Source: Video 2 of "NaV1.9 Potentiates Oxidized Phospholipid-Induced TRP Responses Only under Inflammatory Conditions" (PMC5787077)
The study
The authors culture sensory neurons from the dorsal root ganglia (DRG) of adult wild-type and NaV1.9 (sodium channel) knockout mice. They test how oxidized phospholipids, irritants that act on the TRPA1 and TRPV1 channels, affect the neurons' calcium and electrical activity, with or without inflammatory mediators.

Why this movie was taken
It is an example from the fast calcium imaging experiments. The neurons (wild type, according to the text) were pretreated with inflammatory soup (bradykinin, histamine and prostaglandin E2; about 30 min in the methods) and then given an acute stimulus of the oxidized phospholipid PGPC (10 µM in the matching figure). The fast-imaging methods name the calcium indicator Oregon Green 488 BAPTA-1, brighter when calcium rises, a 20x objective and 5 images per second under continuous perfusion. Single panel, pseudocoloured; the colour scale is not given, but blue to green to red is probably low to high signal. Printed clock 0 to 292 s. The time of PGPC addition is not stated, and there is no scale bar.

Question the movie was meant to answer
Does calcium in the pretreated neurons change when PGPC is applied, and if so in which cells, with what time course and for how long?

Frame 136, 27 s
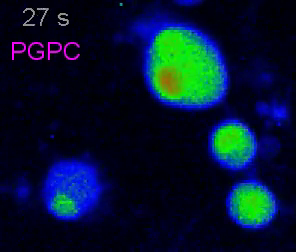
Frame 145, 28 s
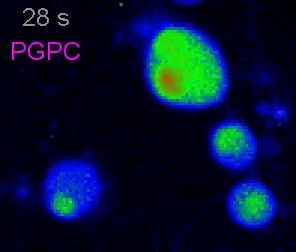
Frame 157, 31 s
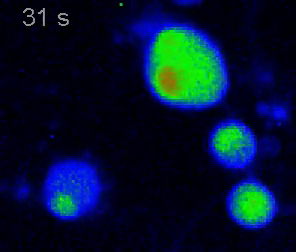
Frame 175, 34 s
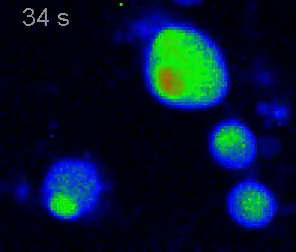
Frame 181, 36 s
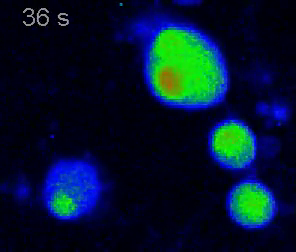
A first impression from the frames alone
PGPC is encoded as a train of discrete calcium pulses that sum into an apparent plateau. Seen: the lower cell's first pulse comes at 21 s and clears by 24-25 s. From 40 to 61 s about ten more pulses arrive 1-4 s apart, each before the last has cleared, so a sparsely sampled trace would look like a sustained rise. Established: DRG neurons turn a depolarizing current into spikes that admit calcium. Inference: a small TRPA1-type current holds the cell near threshold and most of the calcium enters through spike bursts. Slow calcium imaging of oxidized phospholipids could then mistake firing for sustained channel-mediated influx. A small steady influx under the pulses, or oscillatory store release, is not excluded.

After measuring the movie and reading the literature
Pain-neuron calcium pulses overlap; already in the paper
After an irritant lipid, one of the three responding sensory neurons in this movie gives calcium pulses so close together that they pile up, but the source paper already plots this trace and shows in other cells that such pulses depend on electrical excitation.

Three of the four neurons in this movie pulse after PGPC, and in one of those three the pulses pile up. That one is the lower small cell the reader picked. It is quiet until 21.6 s, nearly recovers by 26 s, pulses again at 27 to 37 s, then gives ten pulses between 40 and 61 s, 1.2 to 3.6 s apart. An automatic detector finds nine of those ten; over 20 to 63 s its 14 jumps are 8 to 39 times the noise, and it finds none in the large cell or background. The signal is still at 40% or more of the coming peak before 9 of 13 pulses here, but 1 of 6 in the upper cell and 0 of 5 in the left. The overlap is real but not general.

The sampling claim is weaker than stated. Read every 2 s, the paper's slow rate, the trace keeps about three peaks and stays jagged; it approaches a plateau only at 5 to 10 s. Fast pulses alone also fit badly, and a slow component is needed. It stands above the silent cell's drift soon after the train, but not by 280 s. Slow clearance and small steady influx cannot be separated.

Video 1 shows PGPC pulses in three cells, partly overlapping in one, without a plateau.

The mechanism cannot be tested on this cell: there is no voltage record and no blocker. The paper tested it on other cells, at a higher local dose and with no soup described. TRPA1/TRPV1 antagonists, tetrodotoxin and omega-conotoxin cut spike number; nifedipine did not significantly; a few spikes survived tetrodotoxin. PGPC gives a long-lasting inward current and more firing. This supports voltage-gated pulses. It does not show that most calcium enters that way, and 26% of responders give slow transients even at 5 Hz.

Nearly all of it is in the source. Figure 7A plots this cell, though labels 2 and 3 look exchanged between image and traces. The authors contrast a sustained rise at 0.5 Hz with spikes that became visible at 5 Hz. Their slow plateau after soup lasts minutes under continuous PGPC, so it cannot be equated with this 40 s train. Blurring of spikes in DRG calcium signals is also known from proprioceptors.

Verdict: observation confirmed in one cell; pulse mechanism likely but borrowed from other cells; the wider claim unproven; novelty low. The small leftovers are the summing, plotted but undiscussed, and the probable label exchange.

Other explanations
1) Pulses on a steady TRP influx: not excluded, about 35% that it contributes meaningfully. A step component fits slightly better than a slow tail per pulse (rms 0.0187 v 0.0199), too close to decide on a compressed colour scale; the long-lasting current in Fig 4A favours it, the weak pre-pulse foot does not settle it. 2) Oscillatory store release, since the soup contains bradykinin: about 8%; conotoxin and TTX effects argue against it, but these were not tested after soup in Fig 3. 3) Artefact: under 2%; background and large cell give 0 pulses, the global dip at 107 s is outside the window, few pixels reach red. 4) Coupling of the two small cells: 5 of 7 upper pulses fall within one sample of a lower pulse, shifted trains give 3.8, p=0.31, no support.

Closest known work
PMC5787077 (source; opened, passages and all figures): same cell, same sampling-rate contrast, same channel tests. What is left is only the remark that overlapping pulses can look like a plateau, in one cell. PMC6709205 (opened in passages): in proprioceptive DRG neurons calcium transients grow with spike number and frequency, single spikes are not reliably seen at 1 Hz, decay constant 2.6 s, trains over 50 spikes show a plateau in the decay; differs in cell type, indicator (GCaMP6s) and electrical stimulus. PMC5094666 (opened in passages): OxPAPC raises calcium in DRG neurons by TRPA1, Fura-2; no separate pulses described in the passages read. Oehler 2017 is cited by the source and was not opened.

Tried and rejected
Synchrony between neighbours (p=0.31). Pure sum of single-exponential pulses (poor fit). Pre-pulse foot as a receptor-current sign: the silent large cell drifts too and the upper and left cells do not rise. Slow residue lasting minutes: dropped beyond the early part, because the large cell's drift reaches the same level by 280 s. Plateau at the paper's slow rate: at 2 s sampling the trace is still jagged, so the strong form of the claim fails there and holds only at about 5-10 s. Generality: 2 of 3 pulsing neurons do not pile up. Repeated frames, flicker and red saturation as causes.

